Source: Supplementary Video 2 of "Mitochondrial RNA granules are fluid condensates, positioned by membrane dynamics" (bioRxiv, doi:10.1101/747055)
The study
The authors use super-resolution, live-cell and correlative electron microscopy in cultured mammalian cells to study the organisation, dynamics and positioning of mitochondrial RNA granules (MRGs), which contain newly made mitochondrial RNA and RNA-binding proteins.

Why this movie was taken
It is part of the live imaging used to examine the physical nature of MRGs. It shows live U2OS cells stably expressing FASTKD2-eGFP (green), with no other treatment stated, imaged by structured illumination microscopy (SIM) at 37 °C. FASTKD2 is an RNA-binding protein used as an MRG marker: MRGs appear as bright spots, and free FASTKD2 dimly fills the mitochondrial matrix, so the mitochondria are also visible. Single panel, one colour, 107 frames. The methods give 3-10 s per frame for live SIM; the exact interval for this movie is not stated, and no clock is visible. Scale bar 2 µm.

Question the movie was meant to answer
How do the bright FASTKD2 spots behave over time, relative to each other and to the mitochondria that contain them?

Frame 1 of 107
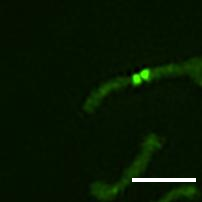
Mitochondria in this U2OS cell transcribe their own small genome, and the new RNA gathers with RNA-binding proteins in the matrix into mitochondrial RNA granules, where it is thought to be processed and matured. FASTKD2 is one of those proteins: its eGFP fusion concentrates in granules, while the free pool faintly fills the matrix and outlines each organelle. Granules have no membrane of their own, so their material state is an open question. Liquid-like condensates should fuse and relax into one rounder body, or exchange material, whereas solid particles should touch without merging. The mitochondria also move, bend, fuse and divide, so the movie can ask whether granules ride passively with them or shift within them.

At the start, one slender mitochondrion with a free tip carries two strongly FASTKD2-enriched granules, side by side about 0.3 µm apart centre to centre. They are in apparent contact but still separated by a notch, and together they span most of the tubule's width. They could be about to fuse, newly split, or merely neighbours; one frame cannot say. The dim matrix beside them may be partly a SIM reconstruction effect. The neighbouring mitochondria show matrix FASTKD2 but no comparably bright granule, so in this small field the marker is concentrated at one site.

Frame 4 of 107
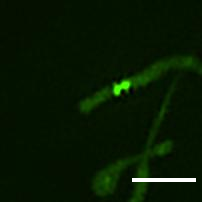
The two granules stay in close contact without becoming one round body. They press into a single elongated mass, show two lobes again, and now form a bent dumbbell joined by a bridge. A simple low-viscosity droplet pair might have rounded up, so the lobes suggest slow relaxation, sticking without mixing, or a narrow tubule holding them apart. At this separation, near the resolution limit, blur or rotation could mimic a brief merger.

The pair also travels with the tubule as it bends and straightens, while its distance to the free tip shrinks from about 1.9 to 1.3 µm. Either the granules move within the matrix, or the end segment shortens or tilts out of focus.

Nearby, a mitochondrion sends out a thin tubule that swings within a few frames and ends close to the granule-bearing one, probably pulled by motors along microtubules. Fusion is not shown. The neighbour it crosses thins into a neck between swollen ends, but whether it has divided is unclear.

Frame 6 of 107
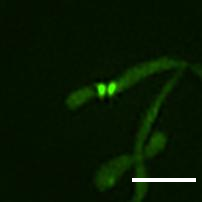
The two granules come apart again while staying paired, so the bridge did not lead to coalescence. FASTKD2 narrows to a thin contact and then leaves a clear gap, yet the centres stay about 0.3–0.4 µm apart. The bridge was therefore probably a transient touch or partial fusion, or blurred overlap as the pair turned; reshaping could also open the gap without much separation. Both bodies now lie elongated across the tubule, but shapes this small cannot reveal fluidity.

The pair and the free tip advance together by about 0.4 µm, staying roughly 1.3–1.4 µm apart. Over this interval the granules mainly ride with their mitochondrion.

The thin tubule fills out with matrix signal and meets that mitochondrion at a narrowed point farther from its tip. Contact is plausible; fusion would need evidence of matrix continuity or mixing. In the neighbour, a faint FASTKD2 focus persists in one swollen end, possibly a smaller granule.

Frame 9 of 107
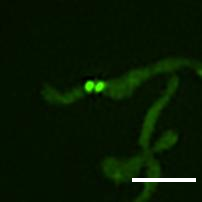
The tip leads and the granules follow: the end of their mitochondrion reaches outward by about half a micrometre while the pair barely moves, then the pair catches up by about 0.3 µm. The segment ahead lengthens and thins, and the matrix behind bulges. A pull on the tip, probably by microtubule motors, would explain this, with the granules carried along as the tubule redistributes its contents. Tilt could contribute.

The granules bridge a second time, then reappear as two rounder bodies, their centres still about 0.3 µm apart. Repeated bridging without coalescence favours reversible contact over completed fusion, though blur can still mimic a bridge. Rounding fits liquid-like relaxation, or simply rotation.

The thin tubule no longer reaches the granule-bearing mitochondrion; a gap of about 0.3 µm opens as that mitochondrion, no longer narrowed there, runs on past. The meeting therefore produced no lasting fusion; a brief exchange cannot be excluded. The neighbour's faint focus persists, suggesting a real small granule.

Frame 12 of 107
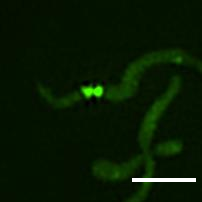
The mitochondrion now shortens and buckles, and the two granules remain neighbours rather than coalescing. First the tip and the pair slip back together by about 0.2 µm while the matrix just behind swells. Both then move outward again, and the swelling draws out into a curved tubule. Meanwhile a small FASTKD2 focus, probably a lesser granule, travels about 0.8 µm along the same mitochondrion toward the pair, whose net shift is much smaller. The incoming length goes into the growing arch, so the body is probably being pushed or slid forward against a resisting front, by motors or moving microtubules. The focus may simply ride along. This mitochondrion therefore holds more than the one strongly labelled site.

The pair tilts and realigns with its centres still about 0.3 µm apart. The outer granule becomes wedge-shaped toward the tip, which could mean deformability, a third unresolved body, or rotation. The thin tubule stays separate, with no renewed contact.

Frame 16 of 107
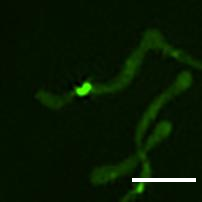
The two granules enter their closest association so far. A bridge forms, they pass through a bent dumbbell, and they end as one compact bean, their lobe centres perhaps 0.2 µm apart instead of 0.3. The union lasts several frames and shortens, which fits slow coalescence better than the earlier touches did. However, its axis also turns sharply, so projection may hide a gap, and separation could still follow.

The tip reaches out, then recoils with the pair before both advance again; the end segment finishes shorter and thicker. Behind them, the arch sharpens into a swollen kink. The small focus stays just behind the kink, so its approach to the pair has stopped.

A second strong granule enters along the other mitochondrion's thin tubule, travelling about 0.5 µm toward the crossing while the far tip swells into a bulb. Granule-rich sites are therefore not unique to the first mitochondrion. The crossed neighbour's two ends now taper into the crossing, making earlier division less likely, although overlap hides the neck.

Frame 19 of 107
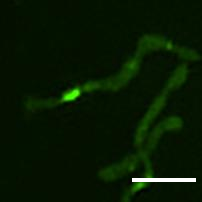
The two granules stay joined, and the joint mass keeps changing shape without reopening. The bean first becomes an unequal dumbbell with only a shallow waist, FASTKD2 staying almost as concentrated there as in the smaller lobe. It then shortens to a compact oval about 0.5 µm long, and finally becomes an evenly filled rod roughly 0.6 µm long lying along the tubule. Earlier contacts ended in a clear notch or gap, so this favours slow coalescence over another brief touch. It is not the quick rounding expected of a runny droplet; a viscous body, stretched as the tubule narrows, would behave this way. Two tightly stuck bodies turning together remain possible. The pair and tip advance together by about 0.4 µm, so the granules again mainly ride with their mitochondrion. Behind them the arch flattens, and the small focus lies in a narrowed stretch between swellings.

In the crossed neighbour, one end retracts while the other extends and bends, suggesting that an undivided organelle is sliding through the crossing. Its faint focus shifts about 0.6 µm toward the crossing, farther than the retracting end, so it probably moves partly within the matrix, or that end stretches. The second strong granule stalls and elongates along its tubule.

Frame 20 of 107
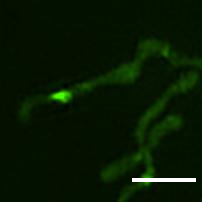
The granule pair again rides forward with its mitochondrion, by about 0.3 µm in one frame, while the tip hooks sideways instead of leading straight ahead. The tubule just behind the pair straightens and thins, and the matrix farther back gathers into a wedge-shaped swelling. This fits tension drawing the front forward, probably by motors, with the granules carried along.

The pair turns from a rod into a teardrop narrowing toward the tip, with a broader, unevenly labelled rear. It still does not round up. That could be one soft body squeezed by the tubule, or two unequal bodies partly overlapping; one frame, possibly blurred by movement, cannot decide.

The second strong granule advances again, by roughly 0.3–0.4 µm toward the crossing, so its stall was brief. The crossed neighbour's faint focus also appears nearer the crossing, while that organelle's end hardly shifts. If it is the same focus, this supports movement partly within the matrix.

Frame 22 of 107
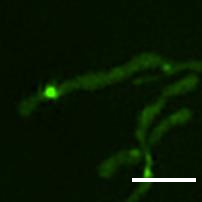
The granule pair condenses into its most compact form so far, passing from a teardrop about 0.6 µm long to a short oval and then a nearly round body about 0.4 µm across. Two merged, liquid-like granules would relax this way. Two granules seen end-on could look similar, and a compact view a few frames earlier lengthened again into a rod, though it stayed one mass. The round state must persist to favour fusion.

The pair moves about 0.3 µm forward, then nearly stops. The tip stays put while its segment shortens and thickens, and matrix spreads forward behind the pair as the arch flattens. Tension probably drew slack out of the arch. The small focus shifts sideways with the sinking arch, riding with its mitochondrion. Beneath it, a faint strand appears, either a new thin tubule or one entering focus.

The crossed neighbour's focus now caps an end separated from the crossing by a dim gap, while its other end extends away. This weakens my undivided-organelle reading: division is possible, though a very thin neck could be invisible. The second strong granule hardly moves.

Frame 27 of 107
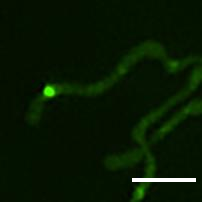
The granule pair has now held a nearly round body about 0.4 µm across for six consecutive frames, without reopening into lobes or a rod. It does so while the tip segment beyond it swings through a sharp bend, which makes a lasting end-on view of two granules less likely and favours coalescence, though it does not prove it. The body barely moves and sits at the bend like a hinge; it may resist deformation or be held in place. Behind it, the tubule thins as the arch rises again, so slack has returned.

The faint strand shortens to a spot, then meets the arch's base near the small focus. This suggests a retracting tubule or a small mitochondrion joining it.

The second strong granule reverses about 0.7 µm from the crossing, mostly within two frames. The crossed neighbour's focus reaches the crossing and leaves its original end; a similar patch later appears on the far side. With the gap closed, division looks less likely than I suggested, but overlap still hides the neck.

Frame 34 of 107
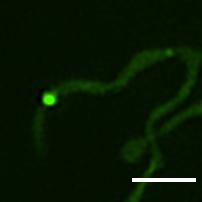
The granule pair still behaves as one body. It varies between round, slightly angular and oval but never reopens into lobes, even as the tubule flexes on both sides. This persistence strengthens the case for coalescence, though two tightly stuck granules would be hard to exclude at this resolution.

The merged-looking granule shifts only about 0.25 µm, while the tip segment swings and lengthens in steps, with a brief recoil, from about 1.1 to 1.7 µm. That segment thins and dims, so the tip is probably being pulled, stretching the tubule rather than drawing the granule along. The dark halo around the granule is probably a SIM effect, so the gap there is not evidence of division.

Behind it, the kink at the arch's base straightens early, carrying the small focus with it, and slack then buckles nearer the granule. The thin tubule's upper end regains apparent contact with this mitochondrion and keeps it for about three frames; matrix continuity is plausible, but overlap remains possible. The second strong granule leaves the field, moving away from the crossing, while the crossed neighbour's end retracts and rounds.

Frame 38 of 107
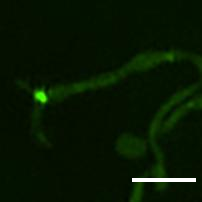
The granule-bearing mitochondrion now comes under pull from more than one direction, and its granule deforms without splitting. A thin side tubule about 0.8 µm long briefly rises from the shaft behind the granule and leaves only a bump one frame later. The shaft then straightens, while another thin process appears outward from the granule, leaving it near a three-way junction. Motor-driven tubule extension is the likely cause. The granule changes from round to a bean about 0.5 µm long, aligned with that process. A soft merged body under strain would do this, but so would two stuck granules turning sideways, so coalescence is less secure than the long round phase suggested. It recoils, then advances, ending only about 0.3 µm outward.

The thin tubule and arch bow outward together, strengthening the case for a lasting junction. Its lower part forks, by branching or by division with overlapping ends. The crossed neighbour's rounded end now sits clear of the crossing, again favouring division.

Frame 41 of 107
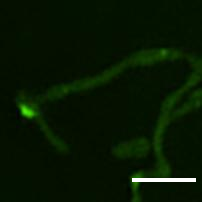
The tip leads and the granule follows again, but now the pull bends the organelle back on itself. The tip swings about 0.5 µm toward the crossed neighbour, mostly in the first frame, stretching its segment to nearly 2 µm. The granule lags, then jumps about 0.5 µm in the last frame as that segment straightens and shortens slightly. Tension, probably from motors, fits this order. The outward process vanishes within one frame, so it was short-lived.

The granule goes from bean to rounded to a wedge almost 0.5 µm long, without visible lobes. Soft deformation or rotation remain possible, and movement during the exposure could add to the wedge. Two weak foci in the shaft also advance, the nearer one farther (about 0.4 versus 0.25 µm), so the shaft slides and probably stretches. It dims beside the granule, perhaps a thin neck, though SIM halo could exaggerate it.

A strong granule enters along the lower branch, possibly the one that left. That branch now appears linked to the thin tubule, making division there less likely. The crossed neighbour's rounded end elongates but shows no link across the crossing.

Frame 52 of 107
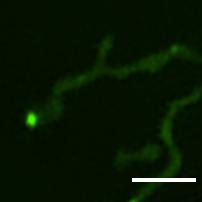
The granule rides an end segment that folds, retracts and remodels, yet it behaves as one body. It advances about 0.7 µm toward the tip by frame 43, leaving a dim fold of matrix behind. It then drifts back about as far over several frames, so the earlier jump was partly elastic or motor-driven back-and-forth movement. The end segment shortens to about 1 µm, re-extends, then vanishes in the last two frames, leaving the granule at the apparent end. It may have retracted, folded beside the shaft or tilted out of focus; division is not shown. The granule passes from wedge through oval to near-round without separating lobes, again favouring coalescence over mere contact, though rotation remains possible.

The shaft rapidly sprouts another side tubule, about 1 µm long, probably pulled by motors. The thin tubule and arch no longer meet within view, weakening my lasting-junction reading, though their junction may lie beyond it. The second strong granule withdraws to the field's margin.

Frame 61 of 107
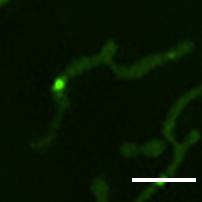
The granule is rapidly repositioned as its folded end segment opens out. It first climbs toward the shaft in steps of a few tenths of a micrometre while the dim matrix loops beneath it. Within one frame it then jumps about 0.8 µm to the shaft, and a thin tubule about 2 µm long hangs beyond it, later hooking at its tip. The "vanished" end segment was therefore probably folded or out of focus, although motors could instead have drawn a new tubule from the loop. Angular shapes during the climb may be motion artefacts of SIM; the granule ends as a compact oval, still one body.

The side tubule shrinks to a knob and is drawn back into the shaft by about frame 58. A second process sprouts nearer the granule from about frame 57 and becomes a clear side tubule at frame 59. It ends as a stubby branch beside a narrow neck in the shaft, where division is possible but not shown. The shaft thus repeatedly puts out and withdraws short tubules. Its other end, beyond the persistent small focus, now looks free and rounded, suggesting that it has separated from what lay beyond, or partly left focus. The second strong granule returns about 1 µm along its tubule, which gains a bulb-tipped branch.

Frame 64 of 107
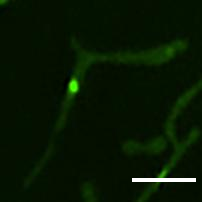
The tip is again probably pulled out by motors, and the granule does not go with it. Over three frames the end segment beyond the granule loses its hook and stretches into a straight tubule, from roughly 2 to 3.4 µm. Meanwhile the granule shifts only about 0.5 µm sideways as the organelle comes into line, its distance from the small focus in the shaft changing little. It is therefore probably held in place by the tubule fitting tightly around it, or by slow movement through the matrix. It remains one compact oval, finally lying along the tubule, as a soft merged body or a simply reoriented one would.

The shaft reabsorbs its stubby branch, and the narrow neck beside it refills, so the division I allowed there did not occur. A thin process then appears at a new corner nearer the granule, and the limbs there straighten, suggesting pull from several directions.

The second strong granule shifts slightly toward the branch point and ends as a streak along its tubule, suggesting deformation or rotation, though the scale bar partly hides it.

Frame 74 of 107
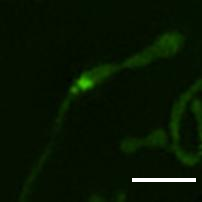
The granule-bearing mitochondrion straightens under what is probably opposing tension, and its main granule gains a small companion. The tip extends out of view, the corner process retracts by frame 66, and the corner collapses into a swelling behind the granule, which first climbs about 0.4 µm toward the shaft, then sinks partly back. From frame 69 a neck forms between that swelling and the shaft's swollen far end; division is possible there, but the matrix still looks continuous.

A weak FASTKD2 focus appears on the granule's tip side by frame 66. It lies about 0.4 µm away and reaches roughly 0.6 µm. In frame 73 a tapering streak runs from the granule to its place, and one frame later it is a separate focus again, about 0.4 µm away. The streak could be a brief bridge between the two, as in reversible contact or incomplete splitting, or blur from movement. The companion may have budded off, been hidden before, or arrived along the tubule. The main granule ends broader, dimmer and irregular, from deformation, material loss or defocus, so its single-body status is less certain.

Elsewhere, the lower branch withdraws quickly between frames 67 and 69, leaving a hairpin and carrying the second strong granule more than 1 µm to the field's margin. That granule goes from streak to compact to streak, fitting deformation or rotation.

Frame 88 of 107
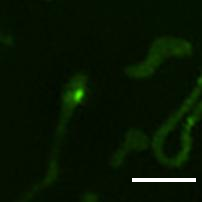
The granule-bearing mitochondrion almost certainly divides, and its main granule stays whole in one daughter. The neck thins, a gap appears by frame 79, and two blunt ends draw apart to about 1.2 µm, as expected after scission under tension; a merely invisible neck is now unlikely. In other mammalian cells, ER contacts and Drp1 drive such constriction, but neither is labelled here. The granule's daughter quickly draws in its new end to a small cap, leaving the granule near that end. The other daughter, with only weak foci, bends into an S, probably as tension is lost.

The granule goes from compact to broad across the tubule, then to a small oval, without separating lobes. Its companion touches it, lies about 0.6 µm away at frame 81, then is no longer distinct; rejoining or defocus could explain this. After division the granule drifts about 0.5 µm tipward as the tubule thickens and later kinks.

In the hairpin mitochondrion, a focus at the bend disappears as another appears on one limb, possibly one granule travelling within the matrix.

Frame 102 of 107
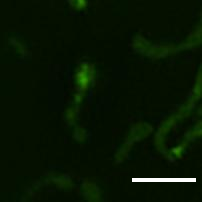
The granule-bearing daughter apparently divides again, and its main granule stays in the shorter, roughly 2.4 µm product. The tubule is already thin and beaded by frame 90, and a faint break shows where the two pieces will part. By frame 92 a clear gap of about 0.4 µm is open. It then widens to about 1.1 µm as the outer piece arches away, consistent with scission rather than an invisible neck.

The main granule drifts about 0.5 µm with the blunt end and changes from a compact oval to a broader, uneven patch. A weak focus reappears on its tip side, 0.5–0.7 µm away, so the companion may never have rejoined, though this could be another granule. Another faint focus lies in the end cap at the last frame. Softening, shedding of material or defocus could explain the spreading, so a stable merged droplet is again less certain.

In the hairpin, a granule moves about 1 µm down one limb to the bend, which barely shifts, supporting movement along the organelle. Tubule sliding could also carry it. The other daughter loses its S-bend and stretches out of view, probably pulled by motors.

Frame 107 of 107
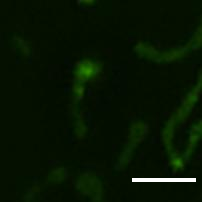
The main granule stays with its small mitochondrion to the end, and its FASTKD2 patch tightens rather than continuing to spread. It goes from an uneven streak to a compact body by frame 104, then broadens across the tubule with a side shoulder. This weakens the case for progressive softening or shedding; deformation, rotation or more than one unresolved granule could explain the change. The tubule straightens, then bends slightly, while the granule and its weak neighbour shift together by about 0.2–0.3 µm. They remain about 0.7 µm apart, so they mainly ride with the organelle and do not fuse. The gap to the outer piece persists, supporting division.

The hairpin's granule stays at the bend, then moves about 0.25 µm outward with it after frame 104 as the loop narrows, probably under motor pull.

Overall, one pair of granules touched and parted repeatedly before coalescing: they last showed a notch at frame 12, stayed joined from frame 13, and were one near-round body from about frame 22. That is good evidence for fusion, and the slow rounding suggests a viscous rather than solid body, but the movie alone does not show mixing or prove a liquid state.

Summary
Mitochondrial RNA granules are membraneless assemblies in the matrix, so motors and membrane remodelling that move a mitochondrion also move them. Timing is by frame only; at 3–10 s per frame the movie spans roughly 5–18 minutes. In frames 1–12, two FASTKD2-rich granules about 0.3 µm apart touched, bridged and reopened repeatedly while riding with their mitochondrion. From frame 13 no clear notch returned. The joint mass shortened unevenly from about 0.7 to 0.4 µm, as a bean, rod and teardrop, and was near-round by frame 22, a merging time of roughly 30–90 s. It held that form through frame 36 while the tubule flexed, then became bean-, wedge- and oval-shaped without separating into two lobes. A second mitochondrion's thin tubule met the granule-bearing one in apparent continuity (about frames 32–43); by about frame 55 that end was free again. The end segment folded and reopened (frames 41–61), then stretched (61–64), often with the granule lagging. A weak companion focus appeared by frame 66. The mitochondrion almost certainly divided around frame 79, and its granule-bearing daughter apparently divided again around frame 91–92. Both times the main granule stayed in one product. By frame 107 it was dimmer and broader, beside a weak focus in a short mitochondrion.

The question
Largely answered. Two granules made repeated, reversible contacts (frames 1–12), then coalesced (13–22) and stayed one body for the many frames that followed. The authors likewise present this movie as a fusion event. The merged body was only about half as long as the pair, yet held at least 1.3 times the signal of either granule alone; the brightest pixels are clipped, so this is a minimum. One granule simply leaving is therefore unlikely. Their companion movie of COS-7 cells shows a similar course: two lobes bridge, part, bridge again and settle into one body. Slow relaxation and later shape changes fit a soft, viscous, liquid-like granule. Tight sticking below the resolution limit cannot be fully excluded, and no mixing of contents was measured. Relative to mitochondria, granules mainly rode along, but sometimes lagged behind a moving tip (frames 6–9, 61–64) or probably shifted along the tubule (hairpin, 88–102). The main granule remained in one product through both apparent divisions (about 79 and 92).

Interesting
First, both apparent divisions left the main granule in one product, so fission may distribute RNA-processing material unequally. The unequal outcome is fairly certain for this granule; its generality and functional effect are unknown. Many divisions could be scored with labelled mtDNA, new RNA, Drp1 and ER.

Second, the granule sat like a hinge while the segment beyond it bent, stretched and dimmed (frames 22–34), and it coalesced while its mitochondrion was repeatedly extending, recoiling and sprouting tubules. In other cells such thin, fast tubules are pulled along microtubules by the motor KIF5B and can carry nucleoids (PMC7478960); motors are not labelled here. A body filling the tubule might resist deformation or slow matrix flow, and membrane movement might press neighbouring granules together. This is speculative, since SIM halos exaggerate nearby gaps. Photoactivating matrix GFP on one side, with the inner membrane labelled, and stopping tubulation would test it.

Third, a weak focus appeared beside the granule by frame 66, was linked to it by a streak at frame 73, and was seen again late in the movie, 0.4–0.7 µm away. It could be shed material, a failed re-fusion or another granule; confidence is low because it was sometimes lost from view. Fast volumetric imaging with photoconvertible FASTKD2 could trace its origin and, with bleaching correction, test whether the main granule loses material.

